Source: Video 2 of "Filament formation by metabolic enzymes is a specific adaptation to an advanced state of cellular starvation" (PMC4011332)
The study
The authors take budding yeast (Saccharomyces cerevisiae) away from nutrients and examine where the enzyme glutamine synthetase (Gln1) is in the cell, in what state it is, and what this means for its activity and for the cells. Gln1 makes glutamine from glutamate and ammonium.

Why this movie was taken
It is part of the basic live-cell description of Gln1 during starvation, in a field of several cells. The cells carry Gln1 tagged with the red fluorescent protein mCherry, shown here in greyscale as a single panel; brighter means more tagged Gln1. Log-phase cells were washed twice with water and put in phosphate-citrate buffer of pH 6 without nutrients; this is time 0. The printed clock is in minutes and runs from 5 to 190 min over 38 frames, about 5 min apart. According to the general methods, images are deconvolved maximum projections of at least 20 images. No scale bar is given.

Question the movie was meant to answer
Does the distribution of Gln1 within cells change after nutrients are removed, and if so how, when, and how similarly from cell to cell?

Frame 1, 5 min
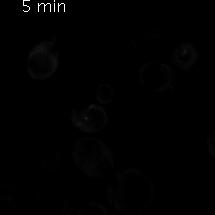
These budding yeast cells have just lost their nutrients, and most of their Gln1 still appears dispersed through the cytosol. Gln1 normally works there, using ATP to join ammonium to glutamate; eukaryotic glutamine synthetases are known to act as decamers of two stacked rings, each active site shared between neighbouring subunits. Without glucose, yeast generally lose ATP and can no longer pump protons out well, so in pH 6 buffer the cytosol probably acidifies. The experiment asks whether Gln1 stays soluble under these conditions or gathers into larger structures.

At 5 min, tagged Gln1 fills a hazy cytoplasm squeezed into rims and crescents around large, round compartments with little signal, almost certainly vacuoles. Smaller dark notches in some cells may be nuclei or further vacuole lobes, which this single marker cannot settle. Gln1 level differs widely between cells, and one bright cell carries a tiny bud, consistent with recent log-phase growth.

The starting state is not fully uniform: one cell already holds about three compact Gln1 spots in its cytoplasm, and another has a short bright patch. These could be assemblies formed during washing and the first minutes, or clusters that predate starvation; without a fed frame, the movie cannot distinguish them.

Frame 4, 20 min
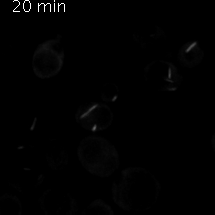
Gln1 is now assembling into straight, rod-like structures in some of the starved cells. The cell with three spots at 5 min has short rods by 10 min; its two upper rods meet at an angle by 15 min and appear as one long straight rod by 20 min, suggesting end-to-end joining or lateral bundling, though projection could superimpose them. The early spots thus look like nascent assemblies, although when they first formed remains unknown.

The small cell with the bright patch has one rod by 10 min, which later swings as a unit, so at this length it is fairly rigid and not firmly anchored. Its large neighbour forms three separate foci that elongate, and a very small cell nearby gains one focus that becomes a short rod. Such linear growth fits ordered stacking better than amorphous clumping: in crystals, yeast Gln1 decamers associate head-to-head, and electron microscopy of starved cells has found aligned fibre segments (PMC13142944).

The response is uneven: the brightest, budded cell and several large cells remain diffuse, while very faint cells contain rods. Gln1 abundance alone therefore does not set the timing; differences in energy state or cytosolic pH might.

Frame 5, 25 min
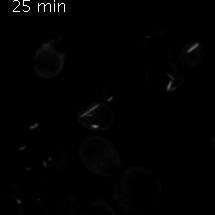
Gln1 assembly is now spreading to cells that lagged, while the first rods go on gaining enzyme. A cell that had only a diffuse rim at 20 min gains a compact focus beside its edge, and a faint cell nearby gains a spot, with a short rod just beside it. Another faint cell's barely visible streak becomes a clear rod. Staggered starts suggest that nucleation, rather than growth, sets when each cell responds.

The longest rod lengthens by only about 5% in these 5 min, yet the Gln1 signal around it rises by roughly a quarter. Additions may therefore go partly to thickness or packing, which this resolution cannot separate, and to a short third rod now visible beside it. That cell's lower assembly has swung round.

The large cell's three rods have rearranged so that two meet in a V; contact or projection could explain this, and such movement supports loose tethering. The bright budded cell is still mainly diffuse, but a brighter patch appears in the cytoplasmic cap near its bud, perhaps a first cluster.

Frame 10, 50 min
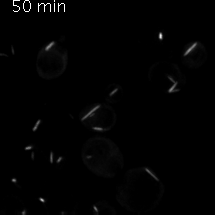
Gln1 assembly has now reached the cells that held out longest, so they were delayed rather than resistant. In the bright budded cell, the patch near the bud resolves into a rod at 35 min, which brightens while a diffuse rim persists, so soluble Gln1 remains. The large cell farthest down shows nothing until a faint streak at 40 min, then has a long rod along its edge by 50 min. A long lag followed by growth within about 10 min supports slow nucleation and fast elongation; its large neighbour only now gains a short rod.

Among the early rods, the longest has nearly stopped lengthening, but the Gln1 signal around it about doubles between 25 and 50 min, so enzyme probably adds to its sides or to the short rod beside it. Several others, including the small central cell's, also lengthen, though tilt contributes to projected length.

One faint cell's streak becomes a short, very bright spot between 30 and 35 min. The rod probably turned toward the viewing axis, but its total signal rises more than threefold, so rapid growth is likely too. The three angled rods keep their arrangement, suggesting lasting contact or confinement, perhaps by the vacuole.

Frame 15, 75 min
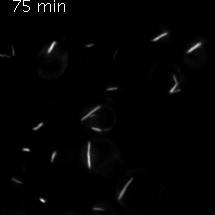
The late-responding cells are now building their main rods from Gln1 that was diffuse. In the large cell that had only a short rod at 50 min, the rod lengthens severalfold within 10 min, then more slowly until it spans much of the cell. In the largest cell, the diffuse Gln1 falls to about a third as its rod brightens, so recruitment of existing enzyme explains the change better than bleaching alone. Its neighbour's diffuse signal drops only slightly, so depletion there is not evident, although glare from the bright rod could hide some loss. The bright budded cell still keeps a soluble rim while its rod gains signal.

In the largest cell, the rod sweeps along the edge from one side to the other, probably moving freely in the cytosol squeezed between vacuole and plasma membrane. Two neighbouring short rods come together by 60 min, cross, and look like one structure by 75 min, consistent with joining or bundling, though overlap is possible.

The very bright spot reopens into a long rod, supporting the idea that it had been end-on. Faint rods also appear in two previously blank areas around 60–65 min and strengthen in place, which favours late assembly in dim cells over movement into view.

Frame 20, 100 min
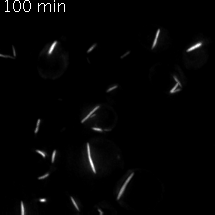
Rod lengthening is slowing, but Gln1 is still being added. In the two large late-responding cells, the rods gain about 15–20% in apparent length over 25 min, far slower than their first growth, while their signal rises by more than half. Most other rods followed also brighten, by about a quarter or more. Because the bright budded cell's rim does not brighten, a general imaging change is an unlikely cause; the rods are probably thickening or packing more enzyme. That cell's rod gains over a third in signal beside a slowly dimming rim, so soluble Gln1 remains available. One late-responding cell also shows a faint focus opposite its rod from about 90 min, possibly a second nucleation.

Long rods now bow or kink, so they are not rigid along their whole length; they probably bend as they press against the cortex or vacuole, although a joint between bundled segments could also kink. In the three-rod cell, one rod extends past its junction by 95 min, through growth, sliding or tilt, which argues against a fixed end-to-end joint.

Full-length rods appear abruptly near the field edge, more likely carried in by moving cells than newly assembled.

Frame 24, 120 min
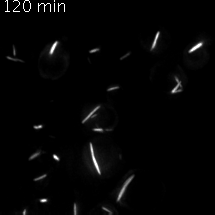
Gln1 rods have nearly stopped lengthening but continue to take up enzyme, now more slowly. In the two large late-responding cells, one rod gains about a tenth in apparent length and the other almost nothing, yet both gain roughly a quarter in signal; the second also looks wider, so enzyme is probably adding to its sides. Both keep their bend, suggesting lasting confinement or a fixed kink. The bright budded cell still keeps a soluble rim, slightly dimmer, beside a rod that brightens by about 15%, so free enzyme is not exhausted there; slow addition or a partly non-assembling pool would both fit. The faint focus opposite one long rod persists without clear growth, so a second assembly may compete poorly for remaining Gln1.

Two short rods in the faint cells shorten in projection while brightening, probably tilting toward the viewing axis; disassembly should dim them, although folding or compaction remains possible, especially for the notched one. Nearby rods also swing, whereas cell-spanning rods hardly turn, as expected if length restricts rotation.

In the V-shaped pair near the field edge, one rod now extends past the other, suggesting sliding rather than a fixed end-to-end joint, though overlap remains possible.

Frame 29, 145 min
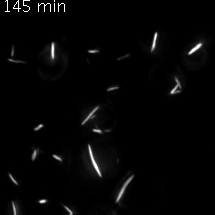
Gln1 assembly is slowing toward a steady state, and the enzyme held in rods shows no loss over these 25 min. In the two large late-responding cells, the rods gain only about 4–6% in apparent length, within what a small tilt could produce, but a little over a tenth in signal, so some enzyme is still being added. The faint focus opposite one of them still does not grow.

The short, very bright rod in a faint cell swings, becomes most compact and brightest around 130 min, then reopens longer and dimmer by 145 min. This reversal supports tilting over disassembly. The notched rod stays short, so its compaction remains unresolved.

In the bright budded cell, the rod turns by nearly 30 degrees and appears about a tenth longer while the soluble rim persists. Its total signal hardly changes, so a change of tilt explains the length better than growth.

A neighbouring rod reorients sharply by 130 min, exposing faint material alongside, probably a second rod or loose strand. Rods near the field edge shift by much of a cell's width, most likely carried by loosely settled cells.

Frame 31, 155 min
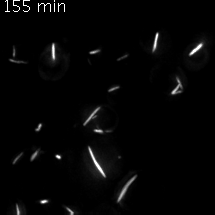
Gln1 assembly is close to steady: in these 10 min most rods turn but gain little signal or length. The two large late-responding cells' rods change by about 2–4% in both; one turns several degrees while keeping its bend, so the bend looks like a lasting property of that rod or its confinement. The focus opposite it still does not grow, and a soluble rim persists in the bright budded cell beside a rod of unchanged signal.

The notched rod now shows an angular outline, passing from a near-straight bar to a hook and then two unequal arms. It may be a gently bent rod or two joined segments seen from a changing angle. Its total signal shows no sustained loss, so it is not dissolving, but this view cannot separate tilt from folding.

A nearby short rod in a faint cell becomes compact and much brighter within 5 min, again consistent with turning end-on rather than disassembling. Another rod near the field edge relocates and reorients, most likely with its loosely settled cell.

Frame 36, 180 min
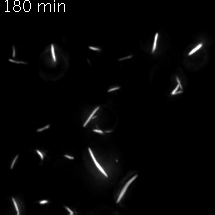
Gln1 stays polymerised without visible shrinkage, with only slow further addition; most change is rotation. Over 25 min the two large late-responding cells' rods alter by about -1% and +4% in apparent length and gain about 4–6% in signal, and the focus opposite one shifts without growing. The bright budded cell keeps a soluble rim, as expected if free Gln1 and polymer coexist.

The notched rod, after collapsing to a compact notch by 160 min, opens into a long, dimmer, slightly wavy bar by 170 min, so tilting of one gently bent rod explains its shape better than lasting folding or joining. The bright rod below it also becomes a dot at 165 min, lengthens and dims by 170, shortens again at 175, then reopens.

Such tumbling within 5 min means these short rods are not firmly anchored, or their loosely settled cells are rolling; invisible cell outlines prevent a choice. The three-rod cell's fixed arrangement still suggests confinement or contact.

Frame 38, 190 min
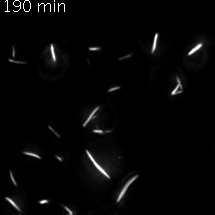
Gln1 ends this period of starvation still polymerised, with most cells showing one or a few rods, diffuse enzyme dim where visible, and no convincing loss. One large late-responding cell's rod appears about 5% longer and the other's about 2% shorter, changes that small tilts could produce, and rod signal changes by a few percent in most cells. The longer rod swings several degrees one way and then back beyond its starting angle, so cell-spanning rods can turn, within limits. A rim of soluble enzyme persists in the bright budded cell.

The wavy bar becomes a thin, straight, dimmer rod, which supports one continuous assembly seen at changing angles. The bright rod below it opens from a short hook into a gently curved bar. Neighbouring rods shift in different directions by up to about half a cell's width, while rods elsewhere barely move, so loosely settled cells are probably rolling.

Overall, cells converge on rods after very different delays, then add enzyme ever more slowly. This movie does not show whether polymerised Gln1 is active or recoverable; other work reports that starvation-induced enzyme filaments are inactive and their enzymes reusable (PMC4850707).

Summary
Gln1, normally a soluble cytosolic enzyme, assembles into rods in starved yeast and stays assembled. At 5 min most Gln1 is diffuse around presumed vacuoles, with a few foci already present in one cell and a short patch in another. By 20 min several cells hold straight rods; laggards nucleate between 25 and 50 min, and a few faint rods first appear at 60–65 min. Once started, a rod can lengthen severalfold within about 10 min. Lengthening then slows, but rods keep gaining signal: between 100 and 190 min most followed rods brighten by about a quarter to four-fifths, at a falling rate. The largest cell's rod gains roughly two-thirds in signal but only about a tenth in length, and looks wider, so late addition probably thickens rods. Rods turn, shift and bow without convincing disassembly. Diffuse enzyme clearly falls in the largest cell but persists in the bright budded one. Linear growth fits head-to-head stacking of decamers and bundled fibre segments known from structural work on yeast Gln1 (PMC13142944), which light microscopy cannot resolve. Energy depletion in acidic medium lowers cytosolic pH, and acidification is reported to trigger assembly of metabolic enzymes (PMC4850707); this movie measures neither pH, ATP nor enzyme activity.

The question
Yes: Gln1 changes from mostly diffuse to concentrated in one or a few rods per cell. The movie answers this clearly for the form and order of the change, and partly for its onset and cause. The 5 min frame shows mainly diffuse enzyme with early foci; 15–20 min shows the first long rod; 50 min shows late cells starting; 75–100 min shows slowing lengthening with continued brightening; 155 and 190 min show stable rods. The large or bright cells followed here converge on rods, but start times, numbers and lengths differ; very faint cells cannot all be scored. In a companion movie of the same treatment, one cell stays diffuse until about 60–65 min and its small neighbour makes no rod by 190 min, so response is not universal by then. Another shows a rod dissolving within about 20 min of glucose addition, linking the state to nutrients. Without a pre-starvation frame, the origin of the earliest foci remains open.

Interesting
First, rod number varies: an early cell with several foci keeps several rods, while two large late cells each make one dominant rod, one with a faint second focus. Early, frequent nucleation may divide the enzyme among competing rods. Confidence is low to moderate, from few cells; test by counting nuclei against onset time, cell volume and single-cell cytosolic pH.

Second, the bright budded cell keeps diffuse Gln1 beside its rod for over two hours, with the rim dimming only modestly while rod signal roughly triples between 50 and 190 min. This could be slow approach to a critical concentration or an assembly-incompetent pool. The coexistence is fairly certain, its cause is not; photobleach the rod and diffuse pool separately, and vary Gln1 dose.

Third, rods seem to lengthen first and thicken later, and the longest ones bow lastingly. Length may be limited by the cell, leaving lateral bundling to continue; confinement by cortex or vacuole could bend them. The late gain in signal is well supported, though saturation in the brightest rods and maximum projection prevent counting molecules; thickening is likely, its cause a guess. Image cortex and vacuole in three dimensions, and examine rods of different ages by electron tomography. An untagged or monomeric-tag control should check mCherry's contribution to bundling.

